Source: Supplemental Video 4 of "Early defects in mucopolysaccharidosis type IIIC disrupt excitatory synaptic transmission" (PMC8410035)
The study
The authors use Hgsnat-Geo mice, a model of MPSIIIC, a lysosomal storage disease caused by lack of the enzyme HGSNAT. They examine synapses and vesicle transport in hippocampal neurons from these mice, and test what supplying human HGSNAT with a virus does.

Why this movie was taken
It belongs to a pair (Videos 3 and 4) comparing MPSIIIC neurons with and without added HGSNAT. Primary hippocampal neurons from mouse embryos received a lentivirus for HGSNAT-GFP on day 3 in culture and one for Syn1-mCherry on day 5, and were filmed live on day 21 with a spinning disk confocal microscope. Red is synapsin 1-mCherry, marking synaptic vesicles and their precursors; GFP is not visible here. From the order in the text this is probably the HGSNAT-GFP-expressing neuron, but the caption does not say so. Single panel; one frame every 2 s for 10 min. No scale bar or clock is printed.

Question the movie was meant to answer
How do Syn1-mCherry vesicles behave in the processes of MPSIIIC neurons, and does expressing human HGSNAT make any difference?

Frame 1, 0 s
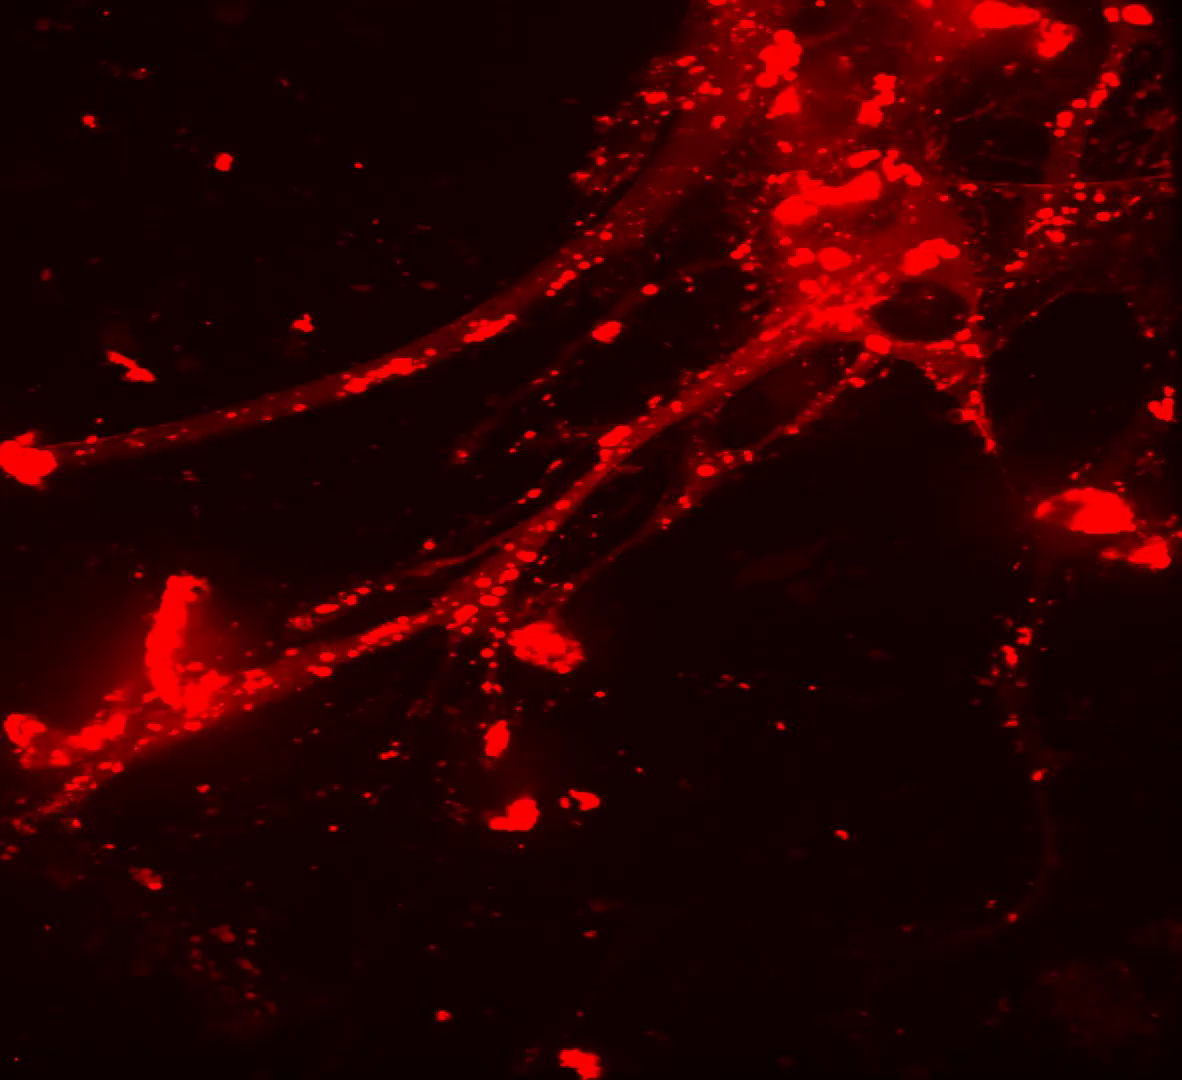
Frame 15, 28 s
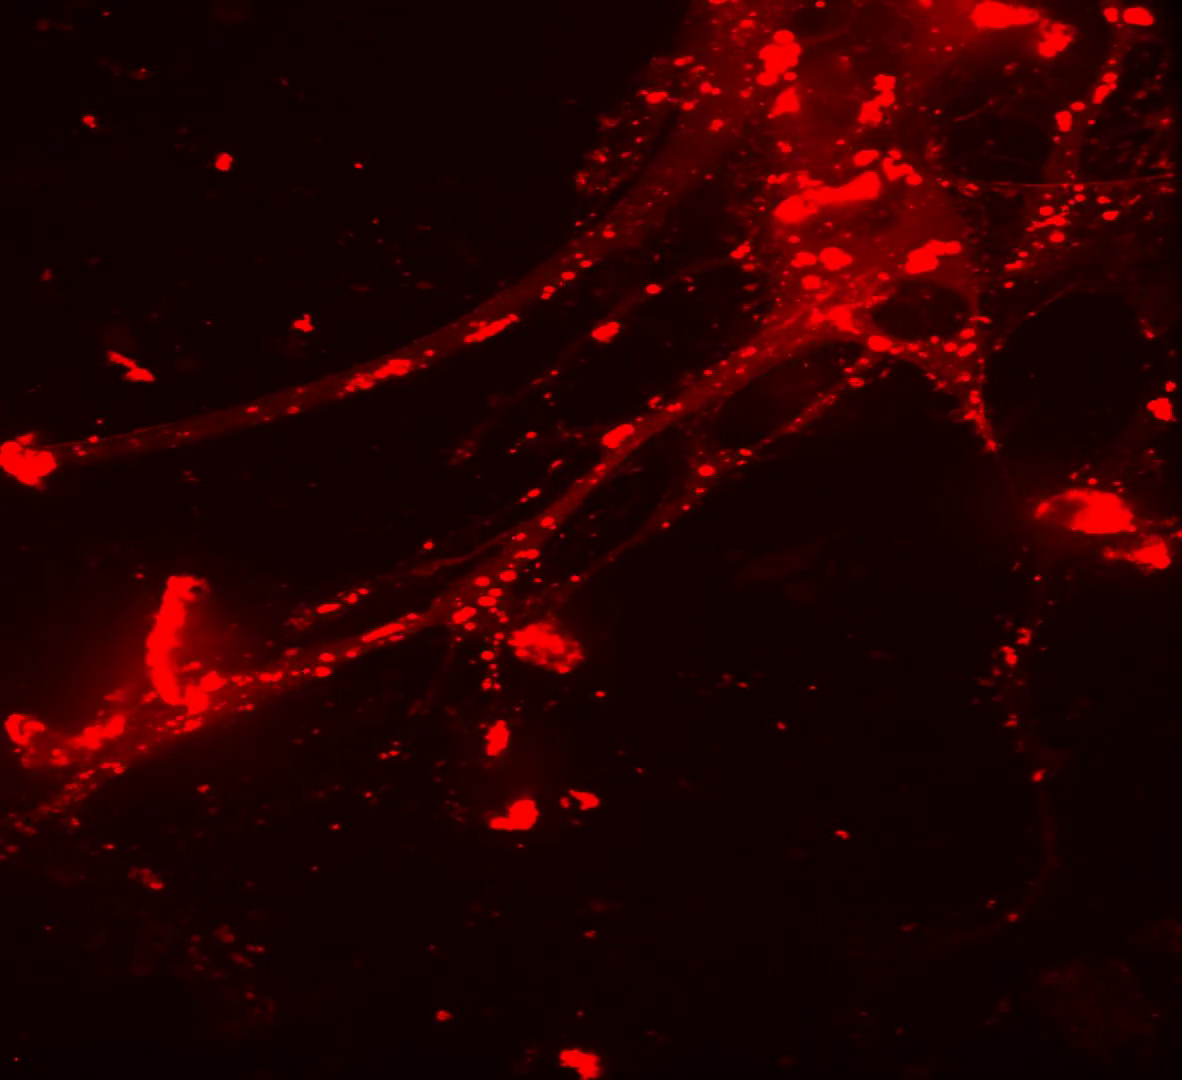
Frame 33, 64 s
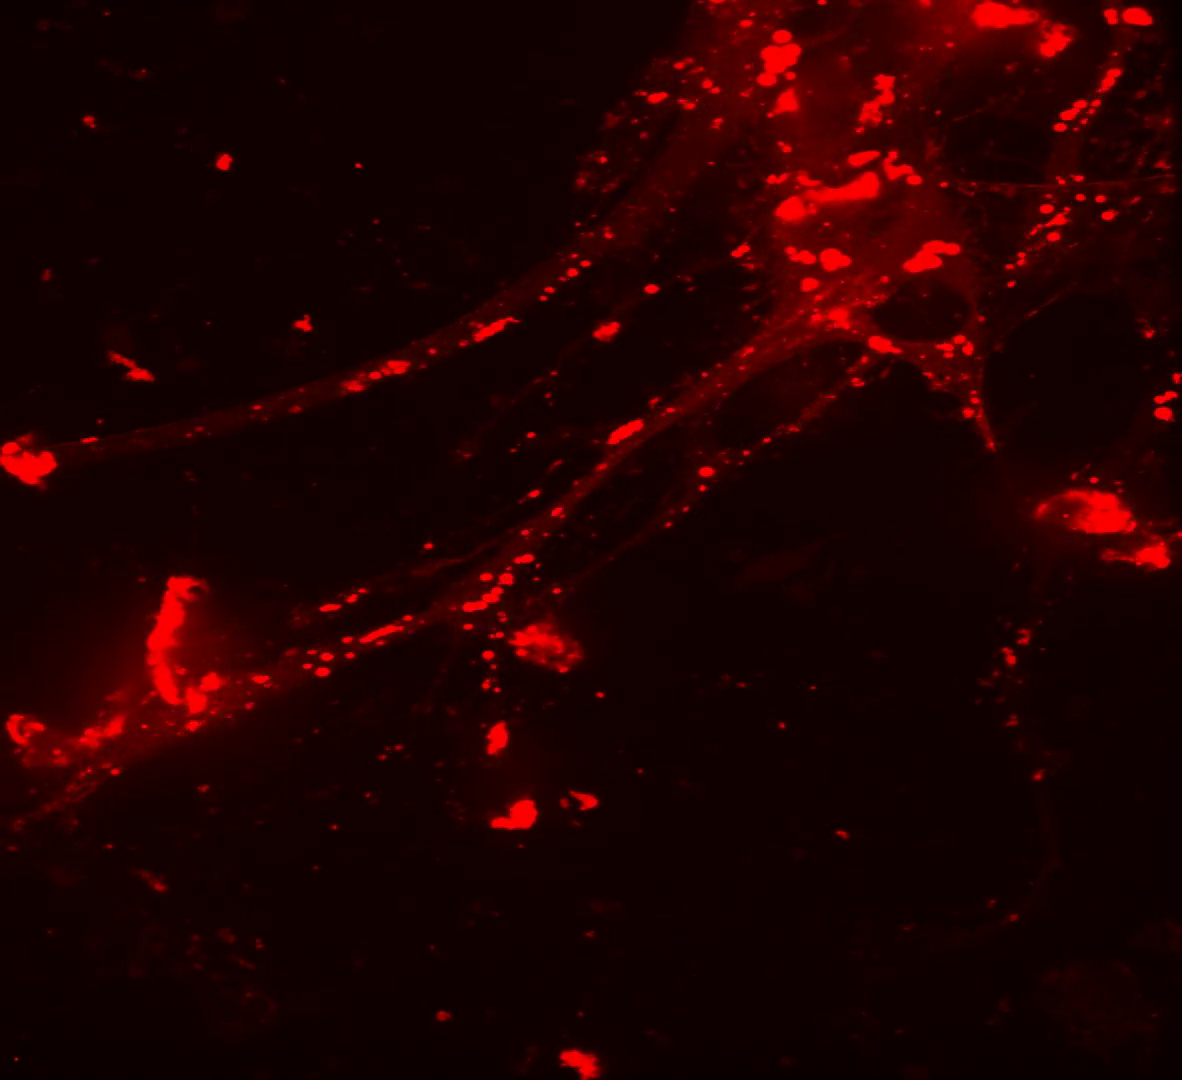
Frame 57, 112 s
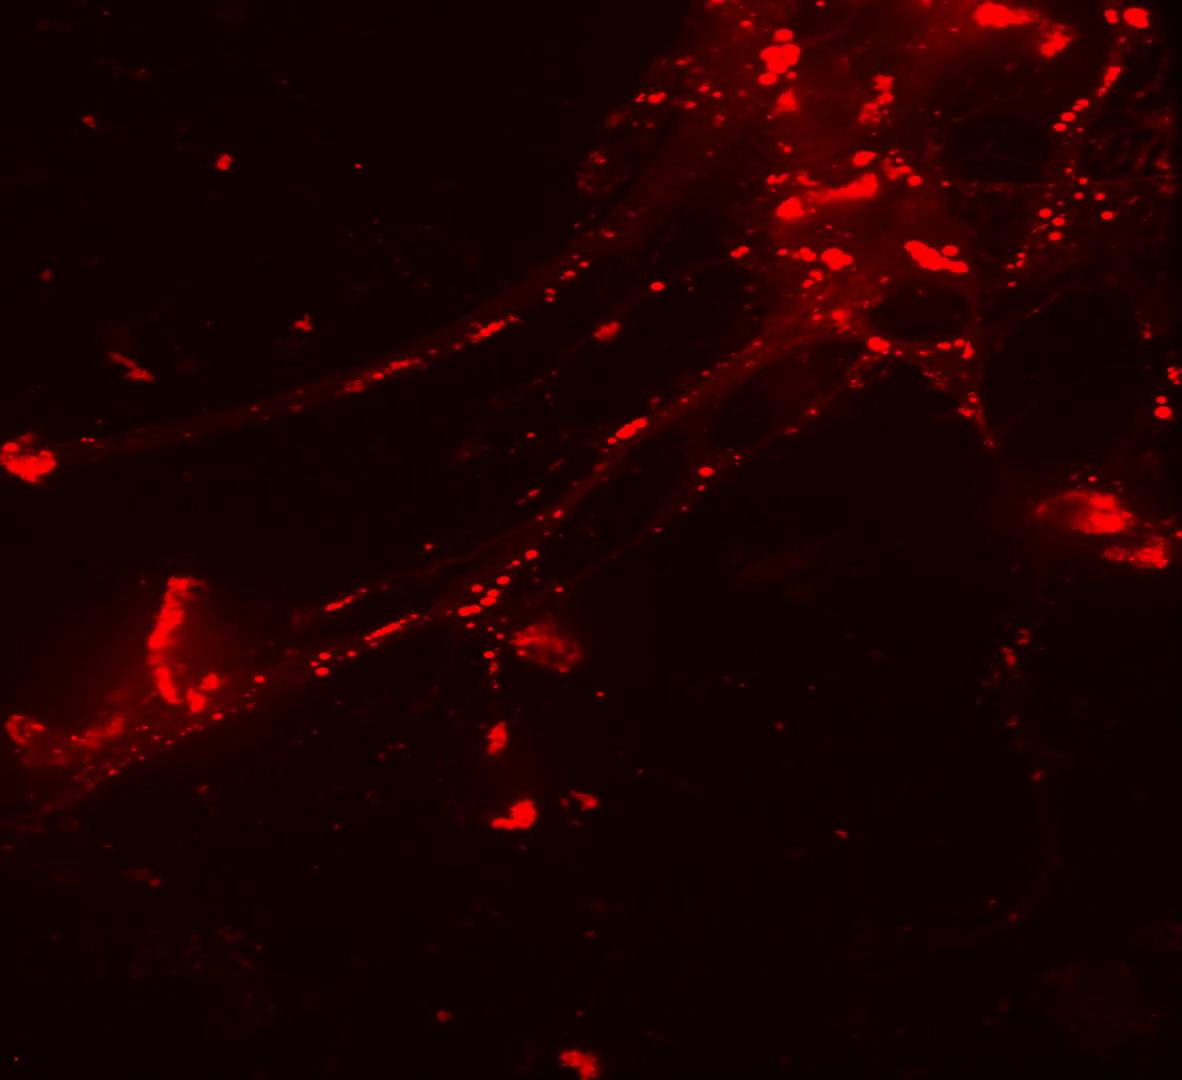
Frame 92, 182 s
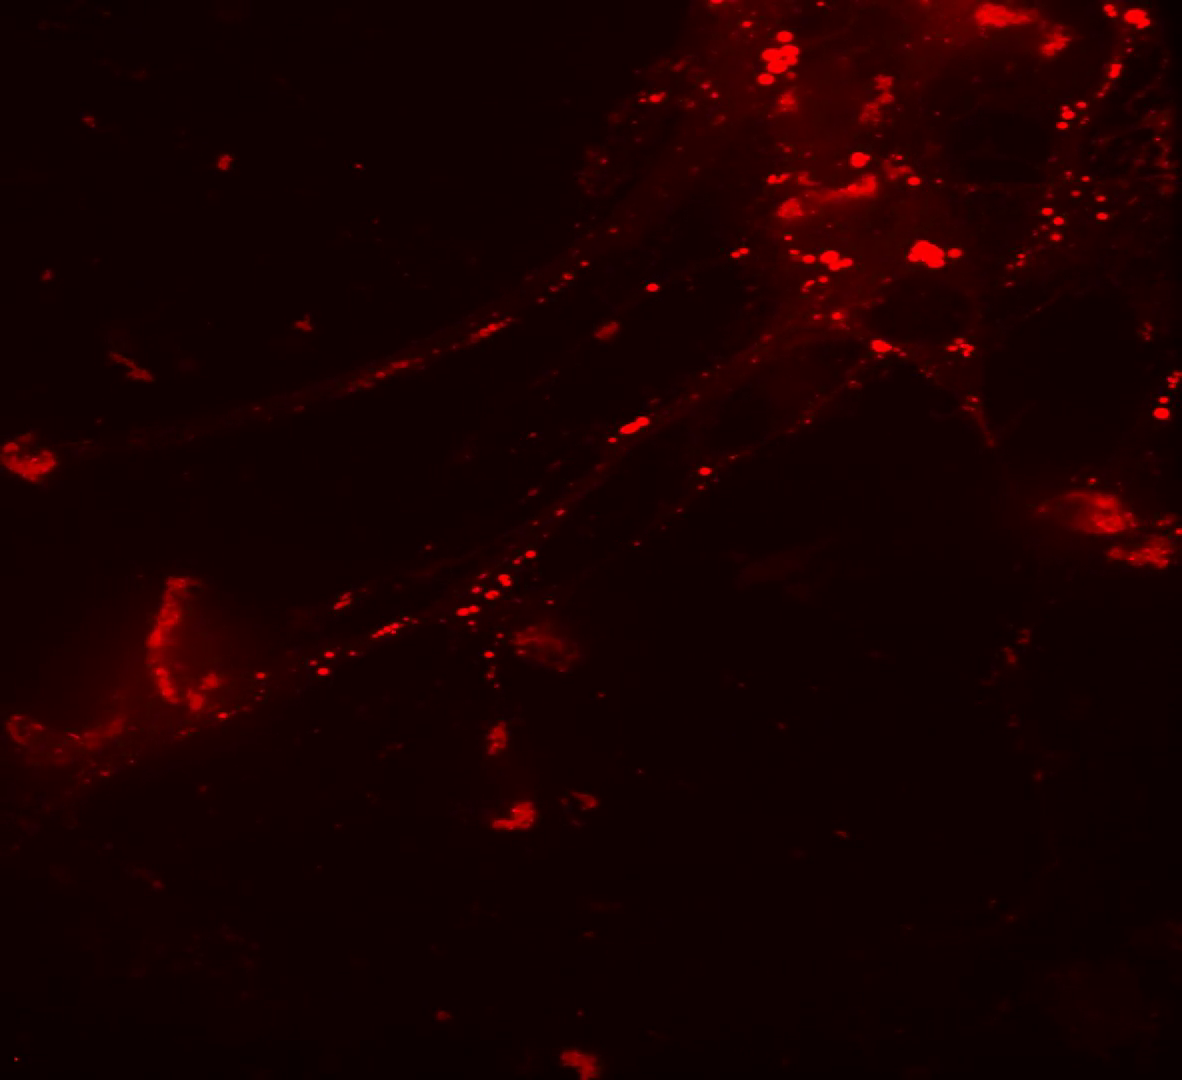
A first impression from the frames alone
Carriers use the same stretch of fine process in opposite directions, and the later one appears to pause where the earlier one began. Seen: at 0-50 s (frames 1-26) a punctum climbs to the isolated body from the side where the stationary row lies. From about 222 s (frame 112) a punctum leaves the body on that same side and runs back along what looks like the same line. It stops at about 276-320 s (frames 139-161) very near the earlier punctum's position at 0 s, then continues to the row. The notes treat these as separate runs and do not compare the paths. Established: synaptic vesicle precursors can move bidirectionally and pause at or near boutons. Inference: this may be shuttling between two sites, with a fixed pause site such as a small unlabelled bouton, a microtubule end or an obstacle. Whether it is one carrier or two is unknown, because it is hidden against the bright body between the runs.

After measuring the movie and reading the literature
Two vesicle packets pass oppositely along one process
In one movie, two different synapsin-labelled packets ran in opposite directions along the same thin nerve process. The second paused near where the first was first seen, but nothing measured shows that this is a special stopping place.

What the idea of a fixed pause site needs is many carriers stopping at one place. This movie offers two passages, and the tests that can be run do not favour it.

The first reader saw a punctum climb a fine process to a bright body beside the soma, and later a punctum run back down the same line and pause near where the earlier one had been. The pixels bear this out, and they largely settle whether it was one carrier or two.

There are two. Carrier 1 climbs from (1031,600) at frame 1, rests on top of the bright body in frames 26-39 and moves to its far rim. Carrier 2 is already on the far side by then, and is parked there for about 196 s, visible at the same time as carrier 1. In frames 113-119 this parked punctum leaves, crosses the body and descends, leaving its place empty. It rests in frames 139-161 and reaches the stationary row by about frame 186. Carrier 1 fades beside the parked punctum at frames 42-50, so a joining or swap there is not excluded. The parked punctum held its brightness better than most of 43 others, but it was near saturation and also bleached slowly later.

The pause lies 0.44 um from carrier 1's position at frame 1 and 0.29 um from frame 4, about one punctum width (scale inferred). But frame 1 is only where filming began. None of carrier 1's three measured stops falls on carrier 2's long rest, and dwell overlap is no better than shifted patterns, p = 0.39. With two tracks the power is low.

Carrier 1 lies left of carrier 2 at 25 of 25 points, median 0.24 um. This could mean separate lanes, but faint marks beside the process and the shaft itself appear to shift the same way by a similar amount. I do not claim lanes.

In wild-type Video 2, one run out and one back, perhaps by a single carrier, use one stretch between stationary puncta. That is 1 of 3 other movies, so such two-way use also occurs without the disease.

The paper shows this field in Fig 10E, but its kymograph box is on another process and its text stresses one-way motion. Bidirectional carriers and shared pause sites are documented with large samples (PMC3103415; PMC7873188). Seen: two carriers, opposite runs, one near-match. Untested: motors, filaments, boutons and cause. It is an ordinary example.

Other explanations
1. One carrier out and back: about 0.03. Against: both visible together in frames 14-42, and the punctum that leaves is the parked one. Loophole: carrier 1 is lost within about 10 px of the parked punctum around frames 42-50, so a swap is not strictly excluded.
2. Carrier 1 joined the parked punctum: about 0.12. For: the parked punctum kept its signal (ratio 1.00) from frames 33-38 to 50-55, while 43 other puncta fell to a median 0.82; it ranks at the 95th percentile. Against: it also bleaches slowly in the next interval with no arrival (0.96 against 0.73, 93rd percentile), and its peak is at or near saturation until at least frame 57. Inconclusive.
3. A fixed pause site (small bouton, microtubule end, obstacle): about 0.08. For: the 0.3-0.44 um match. Against: one near-match, p = 0.39, carrier 1 made no qualifying stop there. The deciding tests (many carriers, plus-end and Bassoon markers) cannot be run here.
4. Neighbouring fibres or lanes, as a refinement of the main reading: about 0.15. For: 25 of 25 points on one side. Against: signs that the process itself moved right by a similar amount; one pair, serially correlated points.
5. Drift, bleaching, compression or splicing as the source of the runs: under 0.03.

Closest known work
Nearest: PMC3103415 (opened; Bury and Sabo 2011). Synaptic vesicle protein transport vesicles move both ways along axons, pause for 107 s on average, and share pause sites with piccolo-bassoon vesicles above chance; one vesicle pauses repeatedly at a site, and several pause there in turn. Same: bidirectional saltatory carriers with nearby stops. Differs: younger neurons, other labels, hundreds of pauses tested against simulation; here one pair. Left as new: only this example in an MPSIIIC culture.
PMC7873188 (opened; C. elegans): precursors moving either way pause at recurring sites equated with microtubule ends but pass without stopping about 73% of the time. A site required at least 10 traverses and 5 pauses, which this movie cannot meet.
PMC7578807 (opened): recycled vesicles move both ways between synapses, using actin. Differs in vesicle type and short bouts.
PMC5746200 (search result only): bundles of like-oriented microtubules in dendrites; a lead, not checked.

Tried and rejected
A second candidate body near x 607, y 332: no matching runs. One returning carrier: rejected, both visible at once. Merge by brightness, repeated against 43 other puncta: inconclusive. Dwell overlap: p = 0.39. Stop-by-stop match: none of carrier 1's 3 stops at the long rest. Separate lanes: weakened by the local shift control. Later carriers pausing at the same place in the 301-frame kymograph: none clear; faint late traces lie elsewhere, near compression noise. Drift and repeated frames do not explain the runs. Body registration after frame 150 was unstable and not used. A check failed on a syntax error; a check ran out of memory on Video 3, reloaded in a check.

